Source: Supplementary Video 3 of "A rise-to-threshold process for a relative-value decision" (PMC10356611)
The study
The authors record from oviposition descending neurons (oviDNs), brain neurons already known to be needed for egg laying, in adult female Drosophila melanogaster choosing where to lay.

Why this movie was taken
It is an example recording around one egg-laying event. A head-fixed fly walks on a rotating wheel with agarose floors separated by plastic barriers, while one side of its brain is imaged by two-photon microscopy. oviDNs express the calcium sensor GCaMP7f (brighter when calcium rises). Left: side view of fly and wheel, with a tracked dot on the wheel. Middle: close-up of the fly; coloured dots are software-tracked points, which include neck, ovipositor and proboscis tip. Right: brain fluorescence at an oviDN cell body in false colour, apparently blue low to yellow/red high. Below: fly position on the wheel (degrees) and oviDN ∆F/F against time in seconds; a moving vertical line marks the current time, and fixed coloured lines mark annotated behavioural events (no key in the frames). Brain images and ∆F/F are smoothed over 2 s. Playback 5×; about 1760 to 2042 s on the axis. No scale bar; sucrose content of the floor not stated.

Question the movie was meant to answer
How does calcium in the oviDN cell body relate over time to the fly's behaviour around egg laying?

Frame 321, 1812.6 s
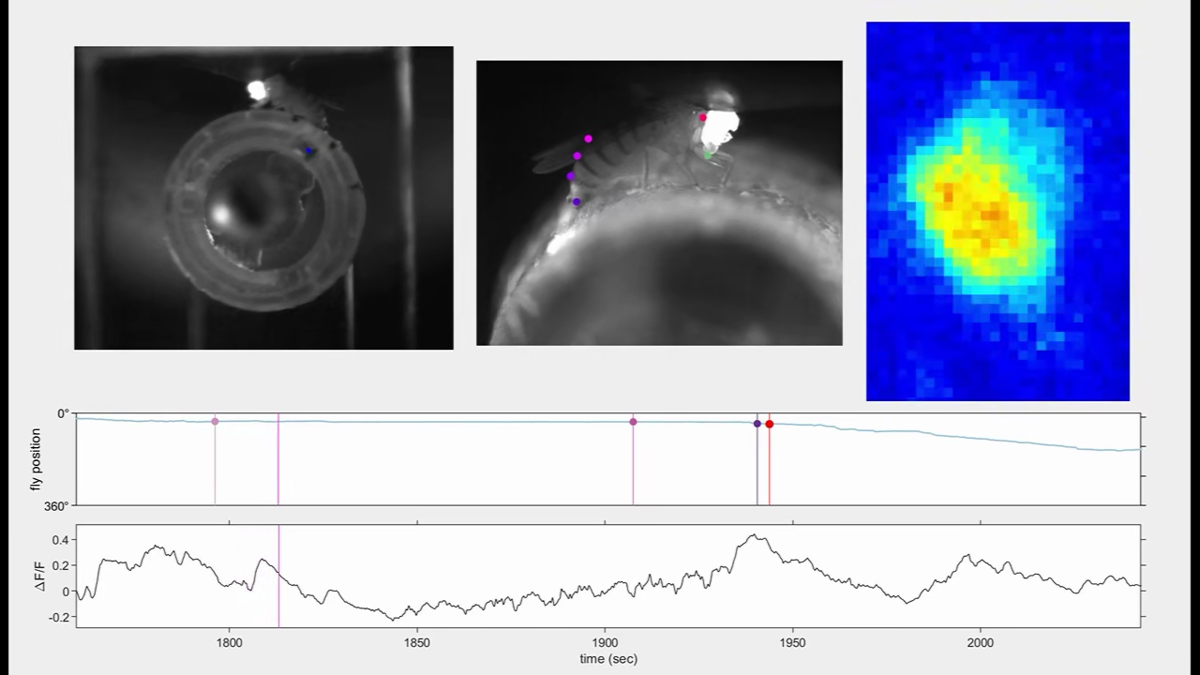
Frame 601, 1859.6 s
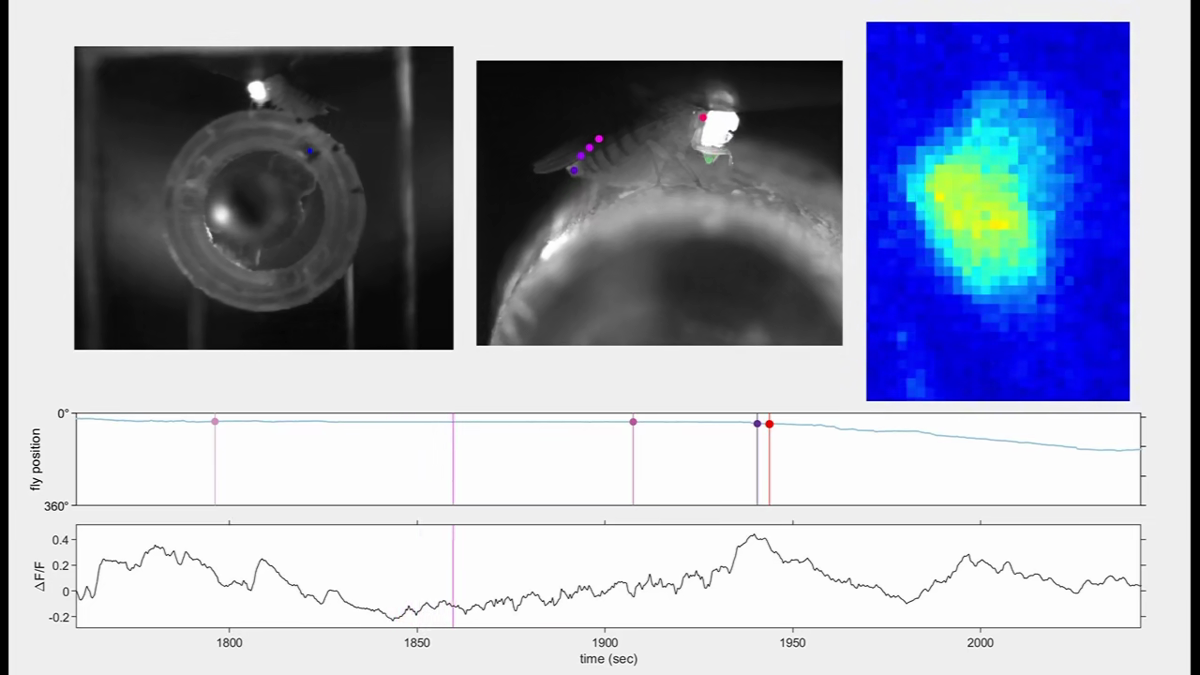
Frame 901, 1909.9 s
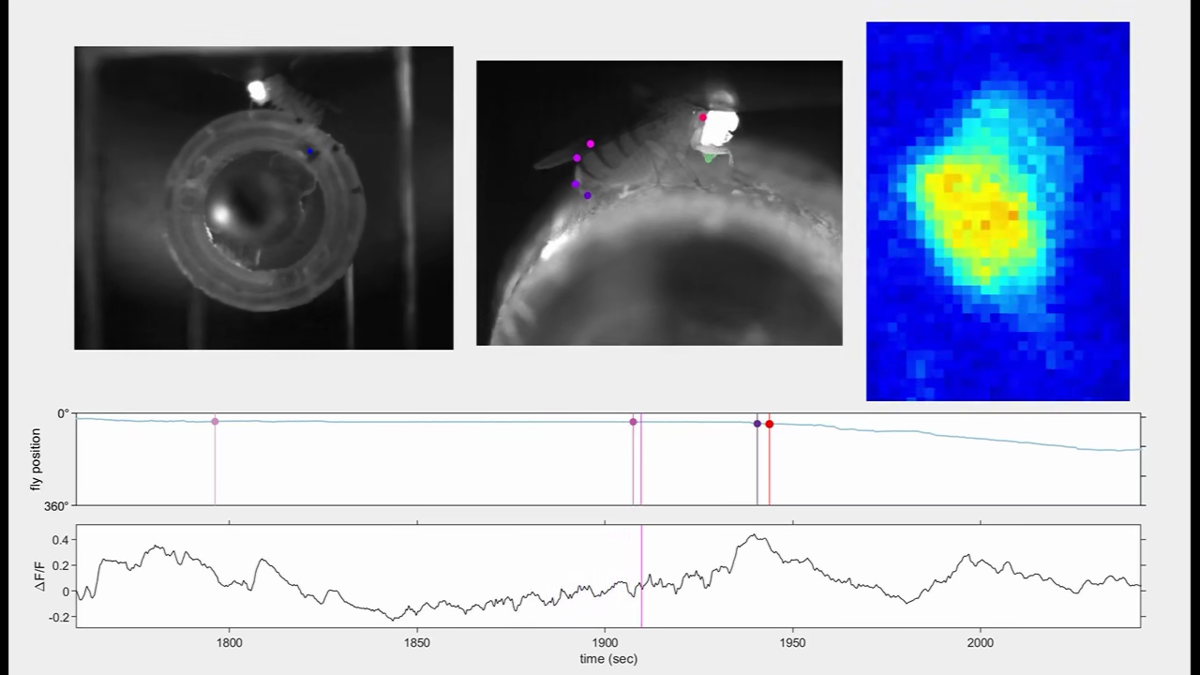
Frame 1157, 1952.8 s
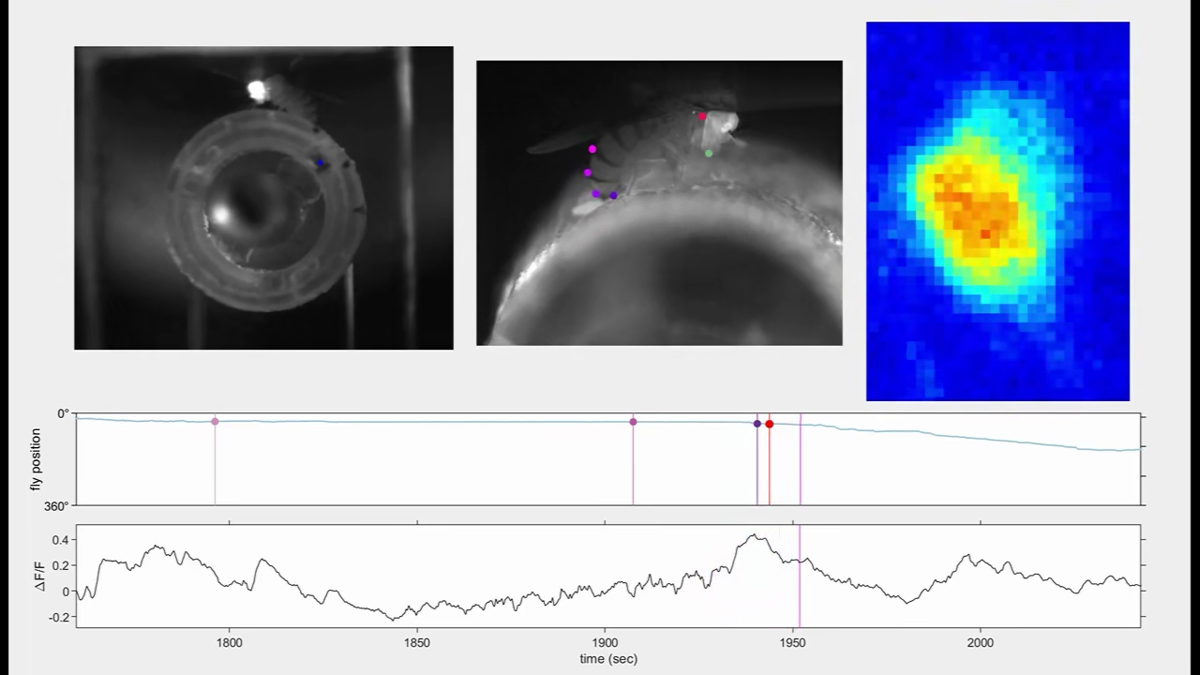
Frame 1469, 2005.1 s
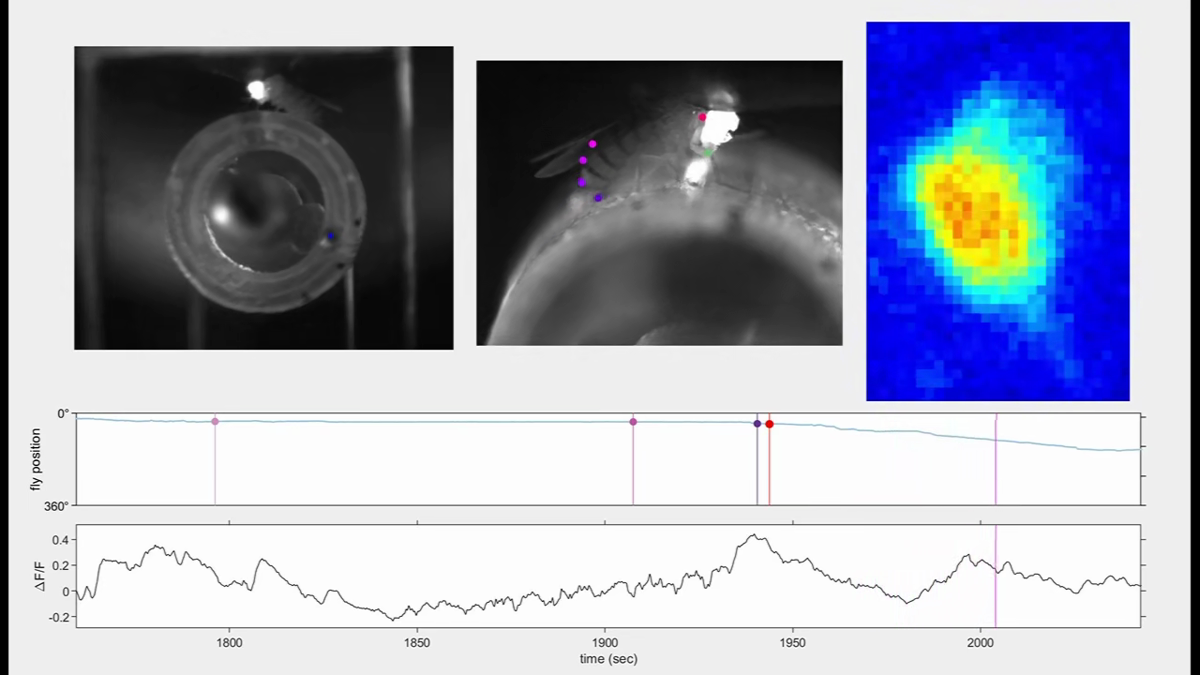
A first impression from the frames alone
The slow ramp happens in a nearly motionless fly holding one foreleg pose. Frames: from about 1860 to 1930 s the wheel barely turns and the kymograph bands are almost flat. The foreleg keeps the same bent pose in front of the mouthparts in every sampled frame from about 1816 to 1920 s and appears in a different position by 1937 s. The abdomen and proboscis still move. Inference: the 'search' before this egg was made without walking, so the ramp can be generated internally or by proboscis, leg or ovipositor sensing at one spot. A quiescent state tied to ovulation could also be involved, and leaving it near 1934 s might contribute to the steep final rise.

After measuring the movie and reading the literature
Motionless ramp is mostly the known ovulation pause
The egg-laying neuron's slow calcium rise does begin while this fly stands still with a front leg folded under its head, but most of that time is the standing-still ovulation phase the authors already describe, and the fly's mouthparts are moving rhythmically.

The decisive tests cannot be run here: leg tracking over many flies, walking against still searches, and raw image stacks. What follows rests on three movie events from two flies, plus the paper's plots.

Before laying, a female ovulates: her abdomen elongates, then scrunches, as an egg enters the uterus. She then searches and bends to deposit it. The first reader saw oviDN calcium creep upward in a frozen fly with a folded foreleg, and read this as search without walking.

The stillness is real. In 1844-1923 s the wheel marker stays within a fraction of a pixel, and mid and hind leg motion is about a seventh of its walking level. A foreleg is hooked under the head from about 1829.5 to 1924 s. The head end is not still: the proboscis extends 25 times in 1866-1930 s.

'Search' is mostly the wrong label. By the key in Fig. 1g, search starts at about 1907.6 s, so about 63 of 79 s of slow ramp belong to ovulation. The authors say flies stand still then, and walk weakly afterwards on the heavy wheel. Their averages show calcium climbing while speed is lowest. Extended Data Fig. 4 shows 43 traces dipping in ovulation and tending back to baseline around search start, though some stay low until later.

Stillness in ovulation holds in 3 of 3 events from 2 flies. The foreleg fold holds in 2 of 3 events but only 1 of 2 flies; in Video 5 the foreleg is frozen but planted. Two stills of a GCaMP7b recording look like the same hook. I found no mention of the fold in the passages and search results read.

Several results cut against a clean reading. The ripple of calcium is negatively coupled to proboscis extension at zero lag, above chance, which may be optical. The soma's displayed centre drifts with the ramp by 3.4 screen pixels, confounded by brightness. The ripple's sign opposes the ramp, and the mean rise recurs across 43 traces, so movement is unlikely to explain it all. Foreleg release precedes the final surge here, but in Video 4 the surge begins while the leg is still near its held pose.

Verdict: a true observation whose main part is already in the paper. That the slow rise needs no walking in this event is seen; what drives it is untested. The foreleg fold is a small unreported detail, not established as general.

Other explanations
(1) Sensing by the proboscis at one spot drives the ramp. For: extensions accompany the ramp in this event. Against: most precede annotated search; the proboscis does not reach the agar in the frames viewed; short-term coupling to dF/F is negative, not positive (r = -0.33, above chance; a walking control window gave -0.22); extensions are 6/min in Video 4 and 0.6/min in Video 5 during ovulation. Slow summation is untested. Probability 0.1. 
(2) Leaving stillness drives the steep rise. For: foreleg release (about 1924 s) and last extension (about 1927 s) precede it in 1 of 1 main event. Against: in Video 4 dF/F is 0.14 at 4433 s and 0.30 at 4436 s while the leg is still near its held pose, and reached 0.26 at 4407 s with it folded. 1 of 2 events with a hold opposes it. Probability 0.1. 
(3) Brain movement or focus contributes to the trace. For: zero-lag negative ripple, faster than calcium should follow, and soma-centre drift correlated with the ramp. Against: the ripple has the opposite sign to the ramp; extensions did not shift the soma detectably (y p = 0.10, x p = 0.70); the rostrum was glued to prevent such movement; the rise continues after extensions stop; the mean rise recurs in 43 traces. As cause of the whole ramp 0.05; as a contributor to the ripple 0.4. 
(4) The foreleg fold is a quirk of a fly, tether or wheel. For: absent in Video 5, where the foreleg is frozen but planted (pose correlation above 0.8 in 100% of ovulation samples). Against: what looks like the same hook appears in two stills (elongated, scrunched), not in the neutral or search stills, of a GCaMP7b recording. Probability 0.5. 
(5) Sleep-like state: untested, 0.05.

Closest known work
Nearest: PMC10356611 (source, opened): same pause, dip, rise and low wheel speed; left over are the foreleg fold and, in one event, the proboscis rhythm. PMC10244180 (opened, passages): free flies are stationary after egg expulsion in a 'reset' phase with grooming and abdominal contortions probably from ovulation, then explore by walking and proboscis extension; same still phase, but no oviDN calcium or foreleg hold in the passages read. PMC6549446 (opened, passages): repeated labellum contact in bouts, read as search, and foreleg grooming; differs because extensions here occur in a still fly, mostly before search. PMC10713638, PMC12188248 and PMC10881036: search results only, not opened.

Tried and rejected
A first motion script ran out of memory; a first trace extraction gave wrong dF/F values, discarded and replaced. The ovipositor-dot track jumps between dots and was not used. Positive extension-to-dF/F locking was tested and not found; a negative zero-lag coupling was. Soma displacement failed once and was then run; its slow drift is confounded by brightness. Frames with dimmed head light were masked in the motion-energy measures. Video 2 was rejected for leg scoring. Missing tests: leg tracking in many flies and free females, ramp slope in walking versus still searches, raw two-photon stacks; none is possible with these files.

